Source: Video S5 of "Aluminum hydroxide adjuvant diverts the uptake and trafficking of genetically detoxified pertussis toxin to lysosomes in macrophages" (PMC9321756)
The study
The authors add particles of aluminum oxy-hydroxide (AlOOH), a common vaccine adjuvant, to cultured macrophage-like cells (mouse RAW 264.7 and human U-937) and use live and fixed imaging to study how the cells interact with the particles and with a vaccine antigen, genetically detoxified pertussis toxin.

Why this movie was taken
It tests whether coating the adjuvant with nonspecific antibody matters. RAW cells stably expressing LifeAct-RFP (shown white; labels filamentous actin) were given two kinds of particle at the same time: AlOOH labelled with dextran-Alexa Fluor 488 and previously opsonized with human IgG (green), and untreated AlOOH labelled with dextran-Alexa Fluor 647 (red). Cells were incubated with particles for 5 min at 37 °C before imaging. Single panel; each frame is a confocal section, taken every 10 s under tissue culture conditions. The printed clock runs from 00:00:00 to 01:23:10 h. Scale bar 5 µm. No antigen is mentioned for this movie.

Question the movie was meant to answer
How does a macrophage interact with IgG-coated and untreated adjuvant particles when both are present, and does the coating make any difference?

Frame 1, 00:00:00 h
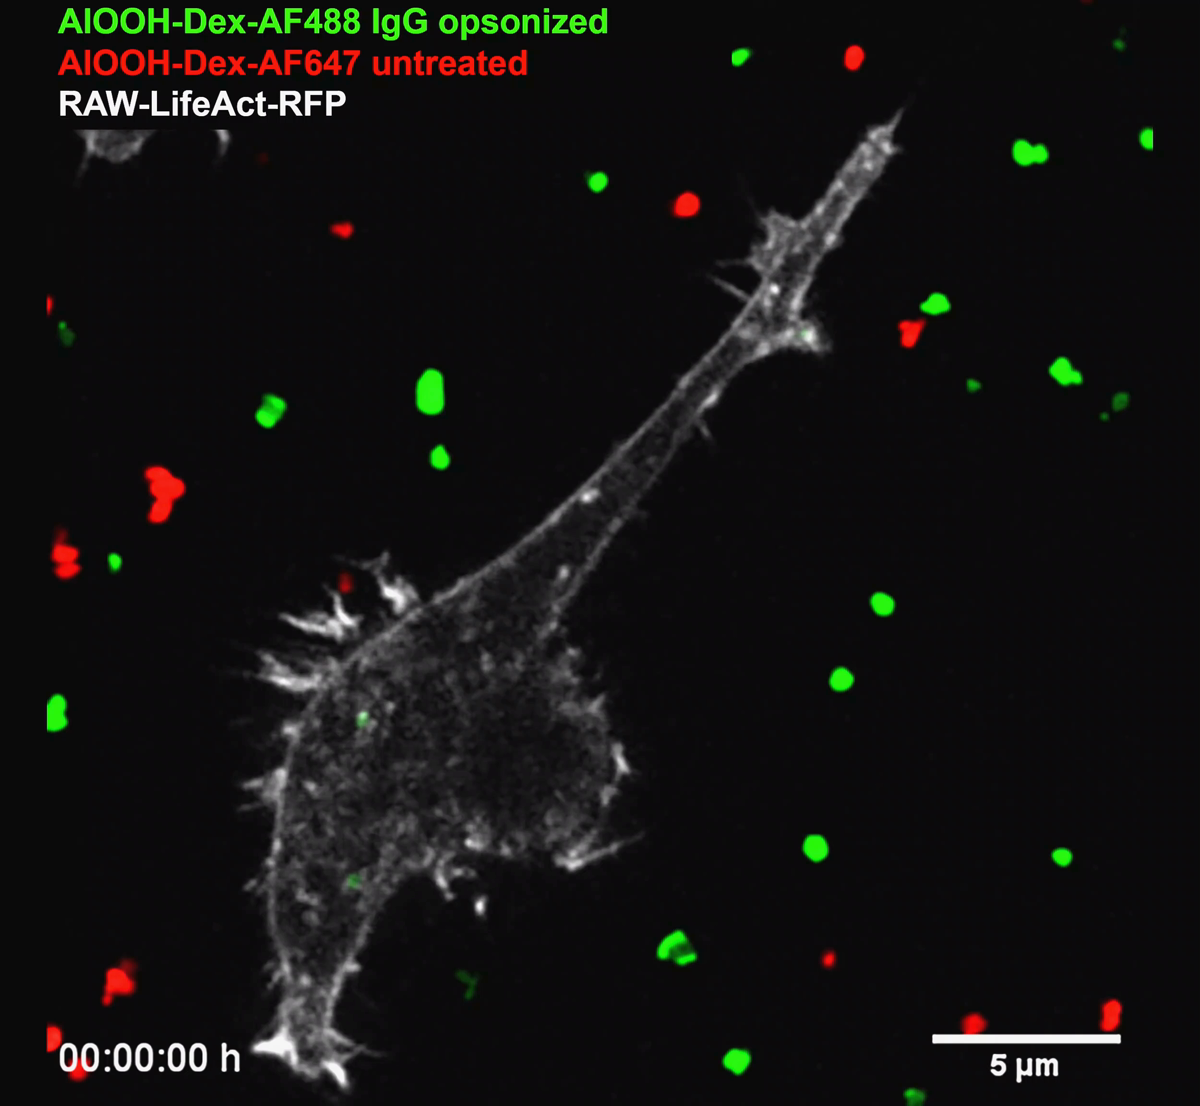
The system is a single macrophage confronted with two versions of one vaccine adjuvant. LifeAct reports its filamentous actin, the network that supports the cortex, pushes out filopodia and ruffles, and builds phagocytic cups. In other work, particle-bound IgG clusters Fcγ receptors, whose Syk signalling drives actin polymerization around the target; uncoated particles must rely on other routes, such as scavenger receptors, adsorbed serum proteins or non-specific membrane contact. By offering both to the same cell, the experiment asks whether the antibody changes capture, uptake or later handling.

The macrophage is now spread and polarized, about 30 µm long, with a long process at one end and a shorter foot at the other. A thin actin cortex outlines it, and the actin-poor zone in the body is probably the nucleus. Actin-rich ruffles and spikes cluster along one flank, where they lie close to a faint untreated particle, and at the foot, so the cell is already probing its surroundings. Most particles of both kinds, mostly submicron to about 1 µm, lie free around it. Two small, dim opsonized signals fall within the cell outline, perhaps taken up during the 5 min preincubation, although one section cannot exclude particles on or under the cell. No complete actin cup is evident.

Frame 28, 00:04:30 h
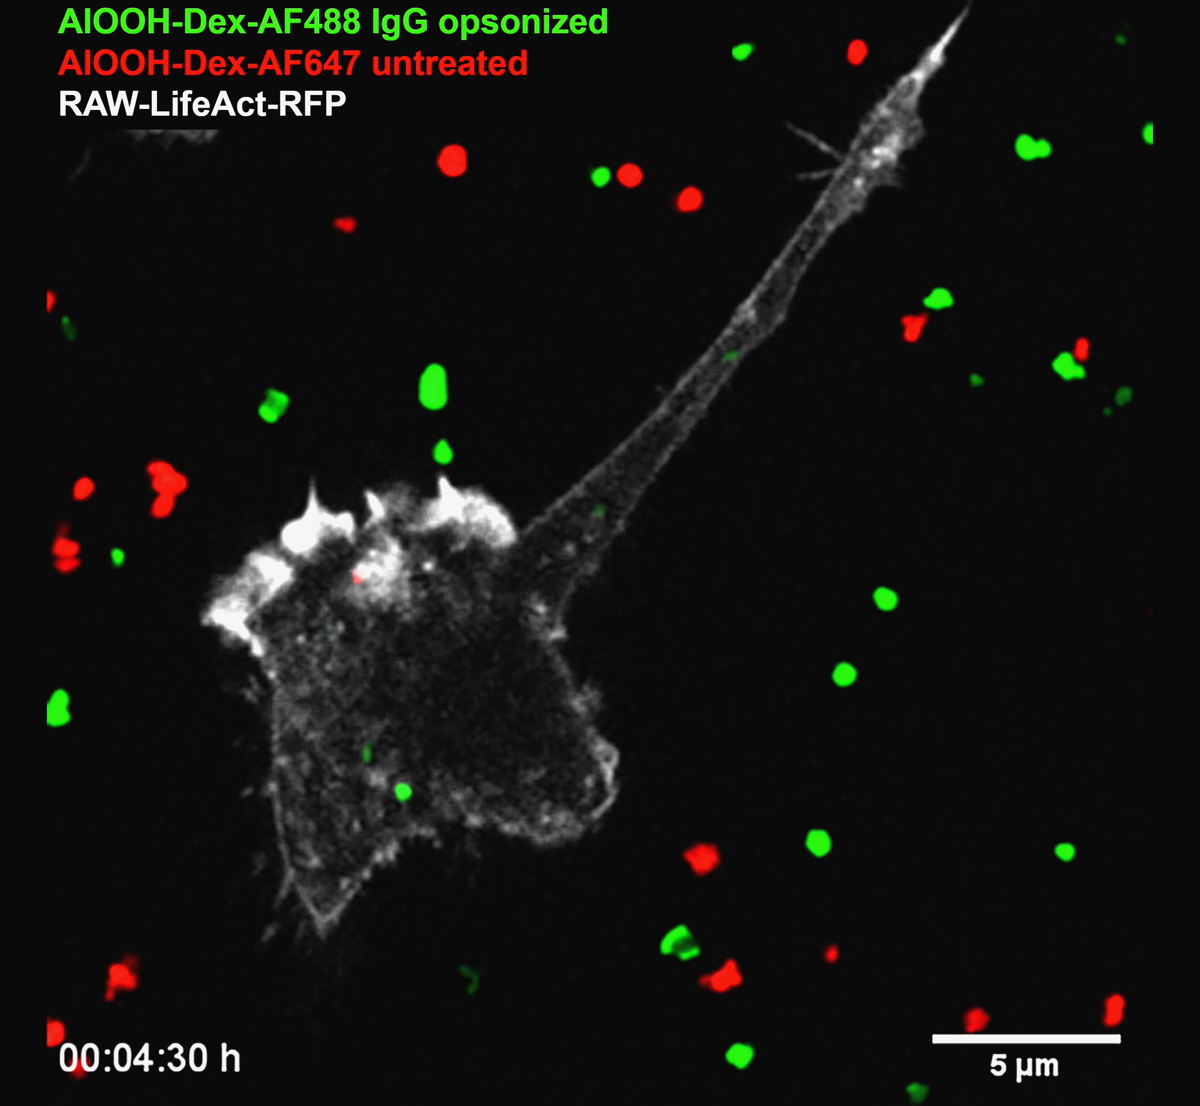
The macrophage has shifted its protrusion to the flank it was probing, and there it wraps an untreated particle in actin. Spikes give way to a continuous, LifeAct-rich sheet by about 3 min, which curls into a ring-like ruffle and then breaks into several peaks, probably through Rac- and Arp2/3-driven branched actin assembly. The foot at the opposite end retracts mainly between 2:20 and 3:00, suggesting lost adhesion and actomyosin contraction.

Actin reaches the untreated particle at 2:40 and covers it by 3:10. From 3:20 to 4:10 a compact LifeAct-dense body of about the particle's own size lies behind the front, too bright to show the particle within, which emerges from it at 4:20, about 2 µm inside the outline. This looks like a phagocytic cup, so added IgG is not needed to trigger one; in other work, solid particles start Syk signalling without a receptor through membrane lipids and moesin (PMC6189171). One section cannot show closure above and below.

Opsonized signals inside the outline change position while free particles stay put, as expected for cargo in moving phagosomes. One at the process's side ruffle appears to travel toward the body. Newly visible untreated particles around the cell have probably settled from the medium.

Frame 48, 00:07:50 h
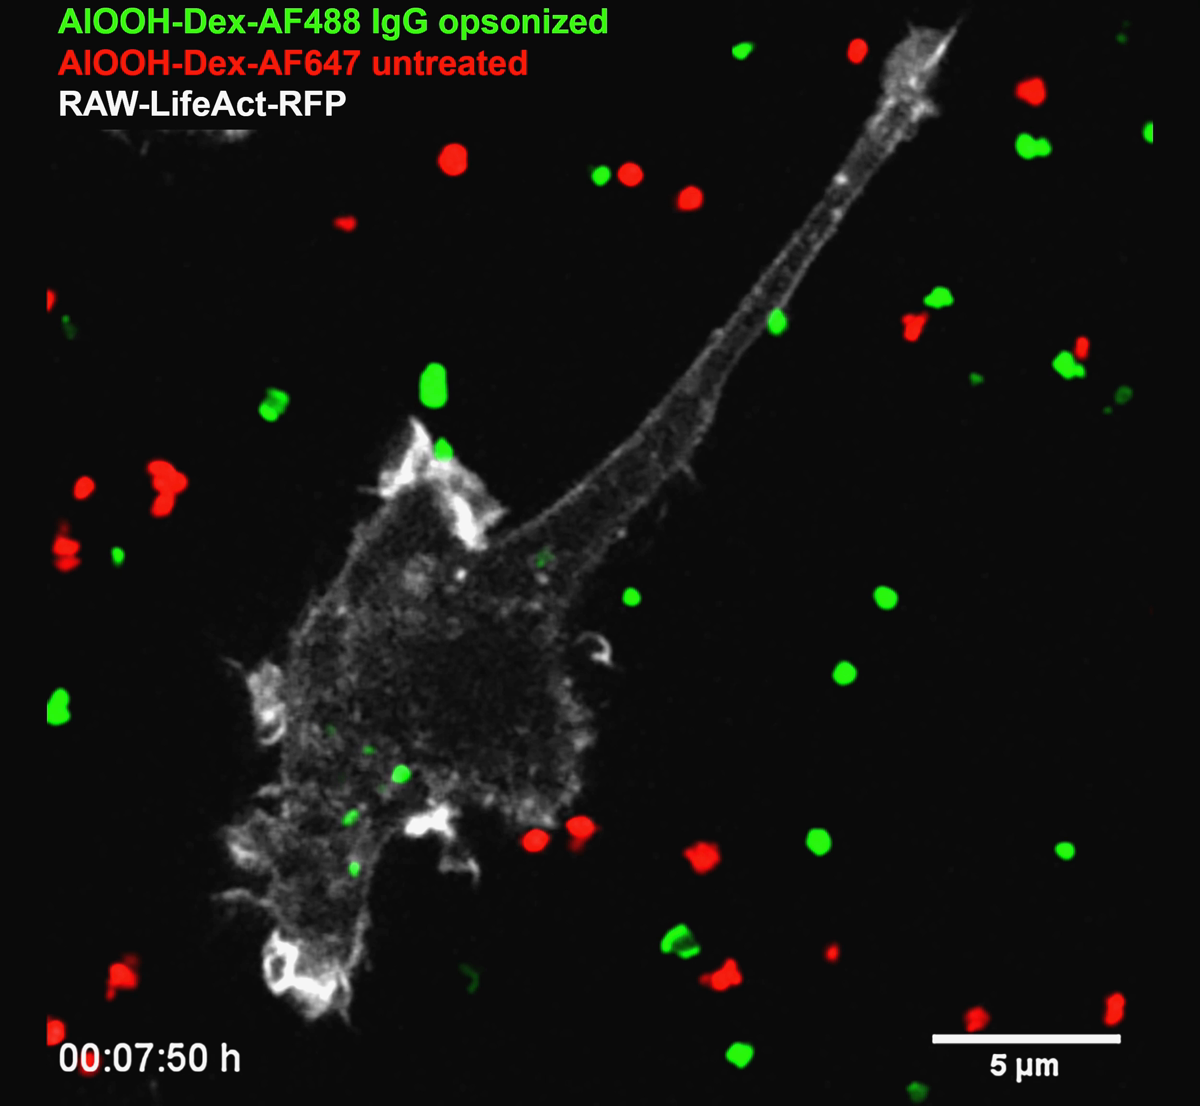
The macrophage appears to complete uptake of an untreated particle while it redistributes its protrusive activity. The particle sheds its actin coat by about 5:30, lies bare some 2 µm inside the outline at 5:50, and a much fainter trace, probably the same particle, lies 1 µm deeper at 6:00 before leaving the plane. Actin coat, uncoating and inward shift are the order expected of a phagosome, although one section does not prove closure.

The broad front briefly fuses into one LifeAct-rich ruffle, then largely collapses by 5:40. From 6:10 actin builds at the retracted foot, which re-extends about 2.5 µm with ruffles along its side, while a narrower lobe grows at the old front. Such competing fronts probably reflect shifting Rac activity and a limited actin supply.

By 7:50 this lobe has reached an opsonized particle that has not yet moved, so this is contact, not proven uptake. Another opsonized particle appears against the long process at 5:40; actin thickens beside it around 6:40, then fades without a visible cup. Two untreated particles arrive beside the cell body but remain outside. Several small opsonized signals appear within the re-extending foot, probably phagosomes moving into the section.

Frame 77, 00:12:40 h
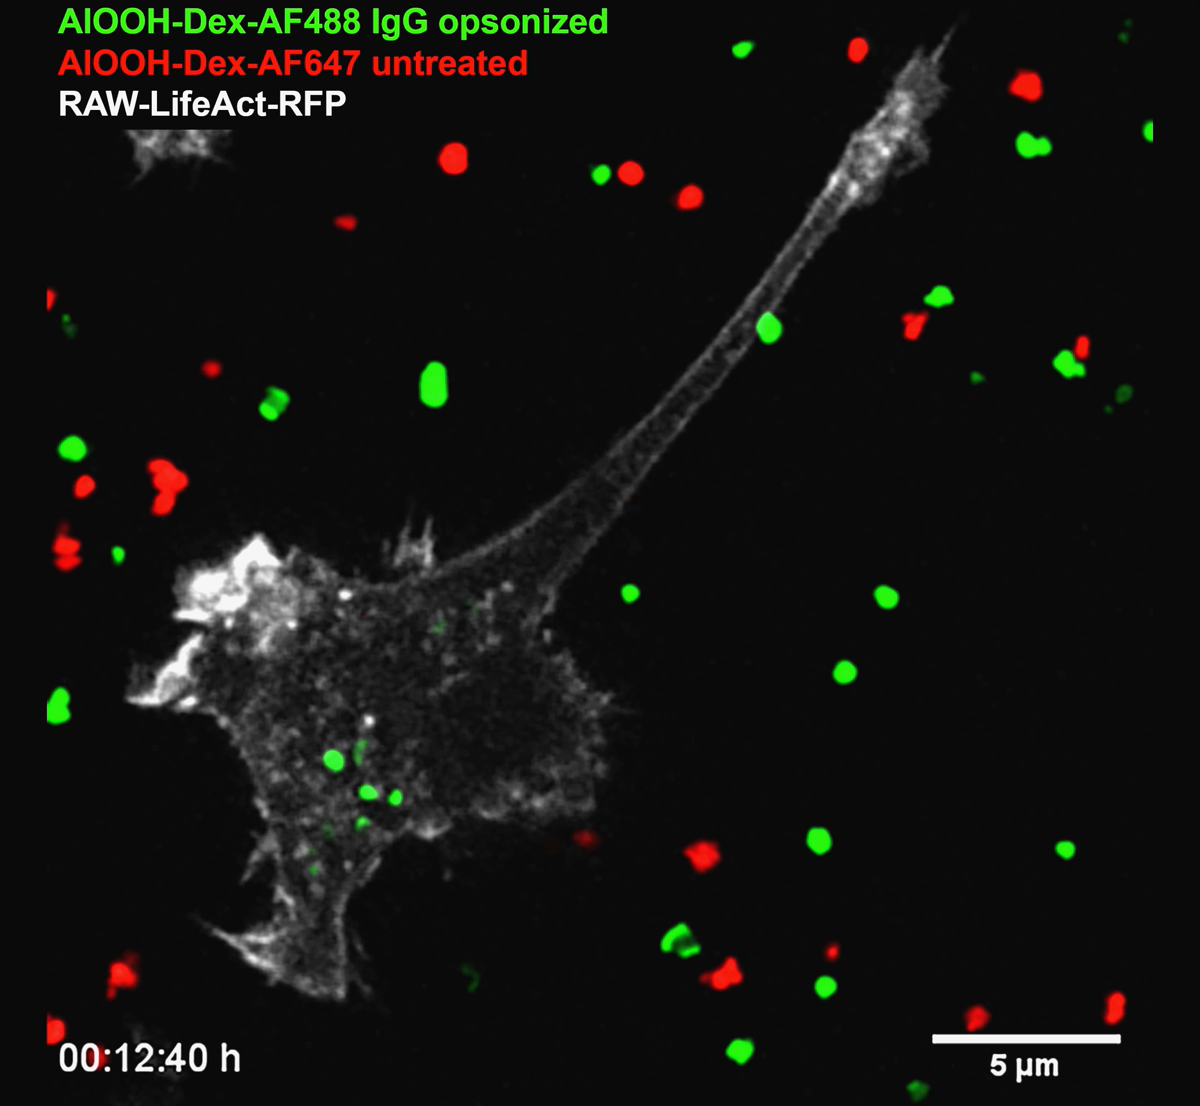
The macrophage appears to capture an IgG-coated particle. The lobe tip covers it with LifeAct-rich actin at 8:40 and still holds it at 9:30; the lobe then retracts, carrying the particle about 3 µm to the cell border by 10:20. At 11:00 it sits just inside the edge, with dense actin on its outer side, then leaves the plane. A larger opsonized particle just beyond never moves, so the pull needs attachment, probably through Fcγ receptors. Engulfment is likely but not shown in one section.

Opsonized signals that were strung along the foot now cluster at its base near the presumed nucleus, as expected if dynein carries phagosomes inward. A bright one that joins by 11:50 could be the new capture or cargo from another plane.

Meanwhile protrusion swings to the flank between lobe and foot as a broad ruffle, which splits by 12:40. The opsonized particle on the process stays put, showing that contact alone does not ensure rapid uptake. The two untreated neighbours slip out of the section and return several times (gone at 8:30 and 9:50, back at 8:50 and 10:30), always outside the outline, so they are not being internalized.

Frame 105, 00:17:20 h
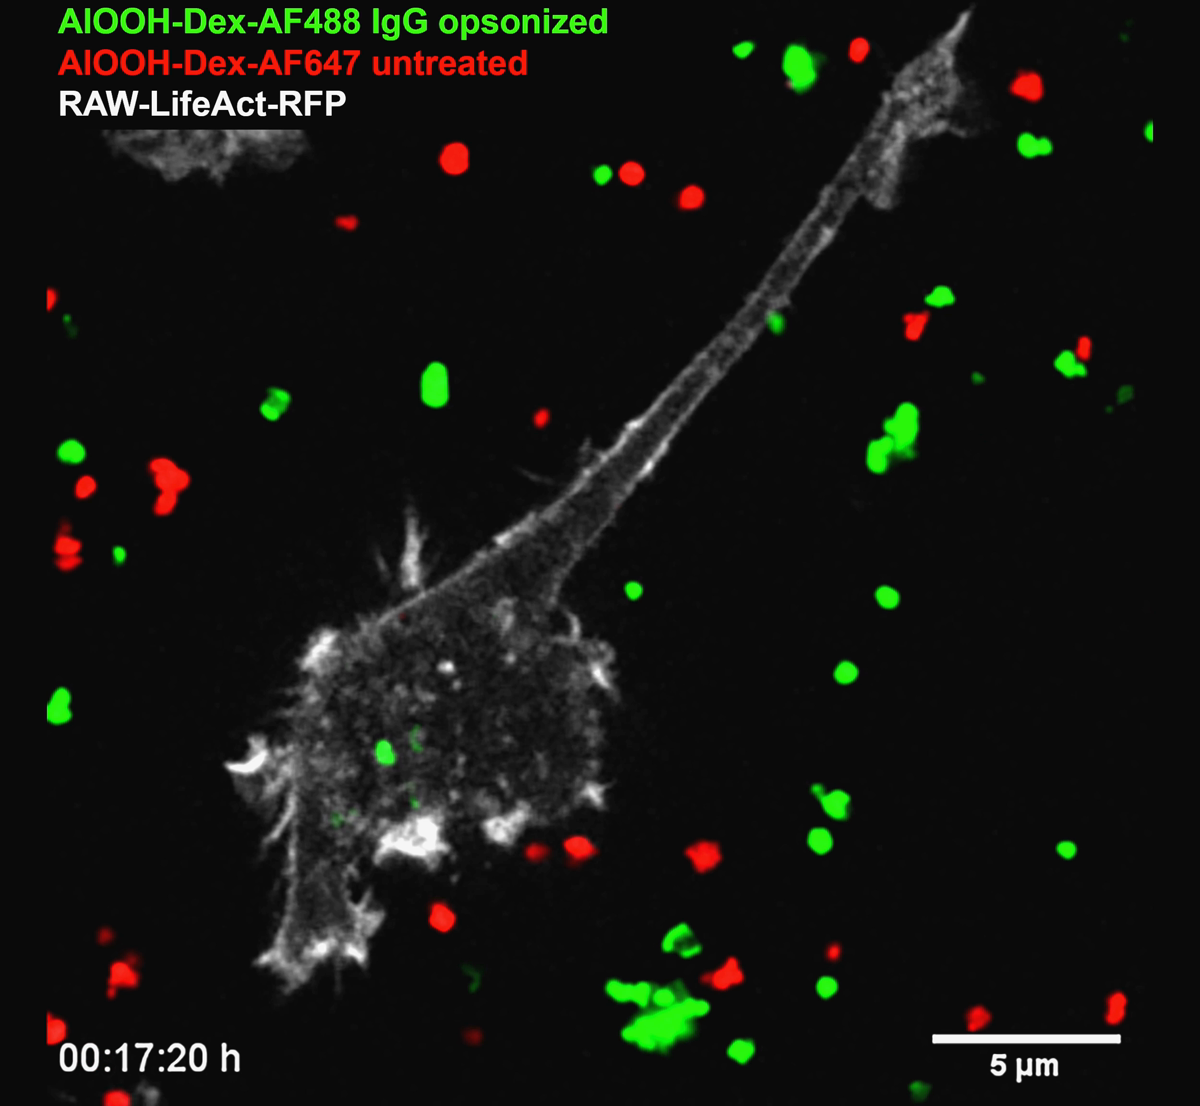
The macrophage keeps its opsonized cargo beside the presumed nucleus while its edge keeps remodelling. The cluster stays together as phagosomes enter and leave the section; the brightest shifts about 1 µm toward the nucleus, consistent with continuing inward transport.

The broad ruffle consolidates at the old front's corner, spreads along the upper flank, then collapses. Between 16:30 and 17:20 this corner pulls back about 3 µm, probably by adhesion loss and actomyosin contraction, while actin builds along the opposite edge and the foot. The retreat bares the ground where the untreated particle was overrun around 3 min, and nothing is left there, so the cell has carried it off, either swallowed or stuck to its surface.

On the process, an actin-rich swelling reaches the stationary opsonized particle by 15:50 and surrounds its near side at 16:30. By 17:20 the swelling has gone and the particle signal is smaller and dimmer: perhaps delayed uptake, or movement out of plane.

The two untreated neighbours keep fading and reappearing outside the cell. A tiny untreated signal on the border of the process base remains ambiguous. Large opsonized aggregates, probably settling from the medium, lie beyond the cell's reach.

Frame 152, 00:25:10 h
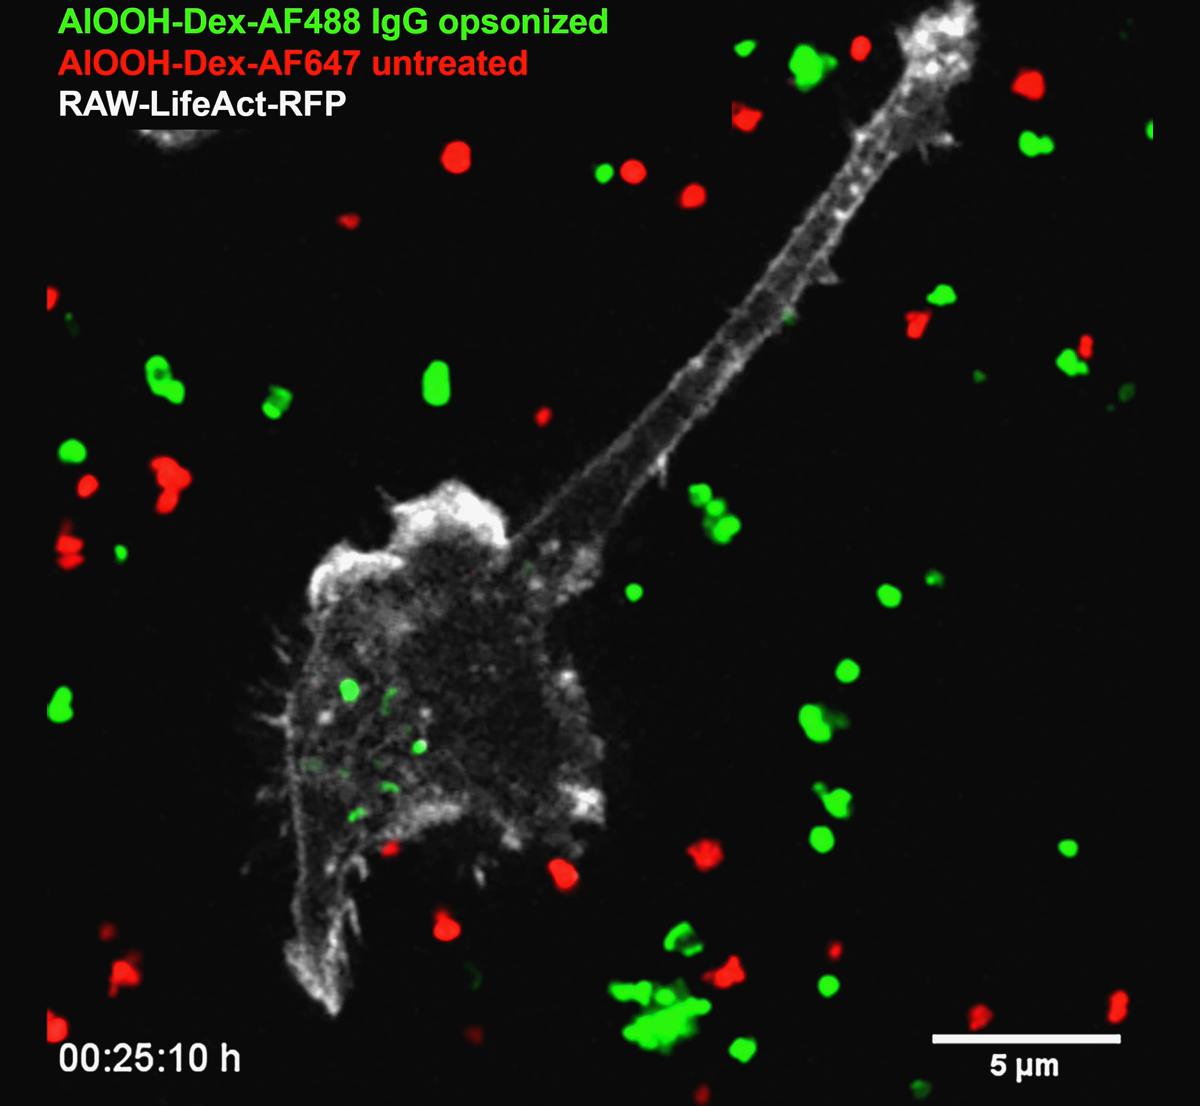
The macrophage lets go of some particles it touches while keeping its opsonized cargo. At 18:40 a dense ruffle between foot and body reaches an untreated particle, then collapses by 20:00 and leaves it where it was. Another untreated particle lies in the resulting notch from 19:40, possibly a former neighbour swept there, and stays at the border through 25:10 without visible entry. Brief actin contact is thus not enough for uptake.

Inside, several opsonized signals persist near the presumed nucleus, and the brightest moves about 2 µm away from the foot. Phagosomes probably shuttle both ways on microtubules rather than only inward. One tiny, very dim untreated signal also stays just inside the upper flank from 19:00 to 25:10, at times over 1 µm from the edge, and moves with the body. It is probably internal cargo, perhaps the particle taken up earlier, now mostly out of plane.

The process-bound opsonized particle is bright again at 18:40, so its earlier dimming was not uptake. It vanishes by 21:20 amid actin spikes and a ruffle, but a faint signal there at 25:10 leaves its fate open.

The foot narrows, and after 23:50 a broad two-lobed ruffle advances over 2 µm from the upper flank, probably renewed Arp2/3-driven assembly.

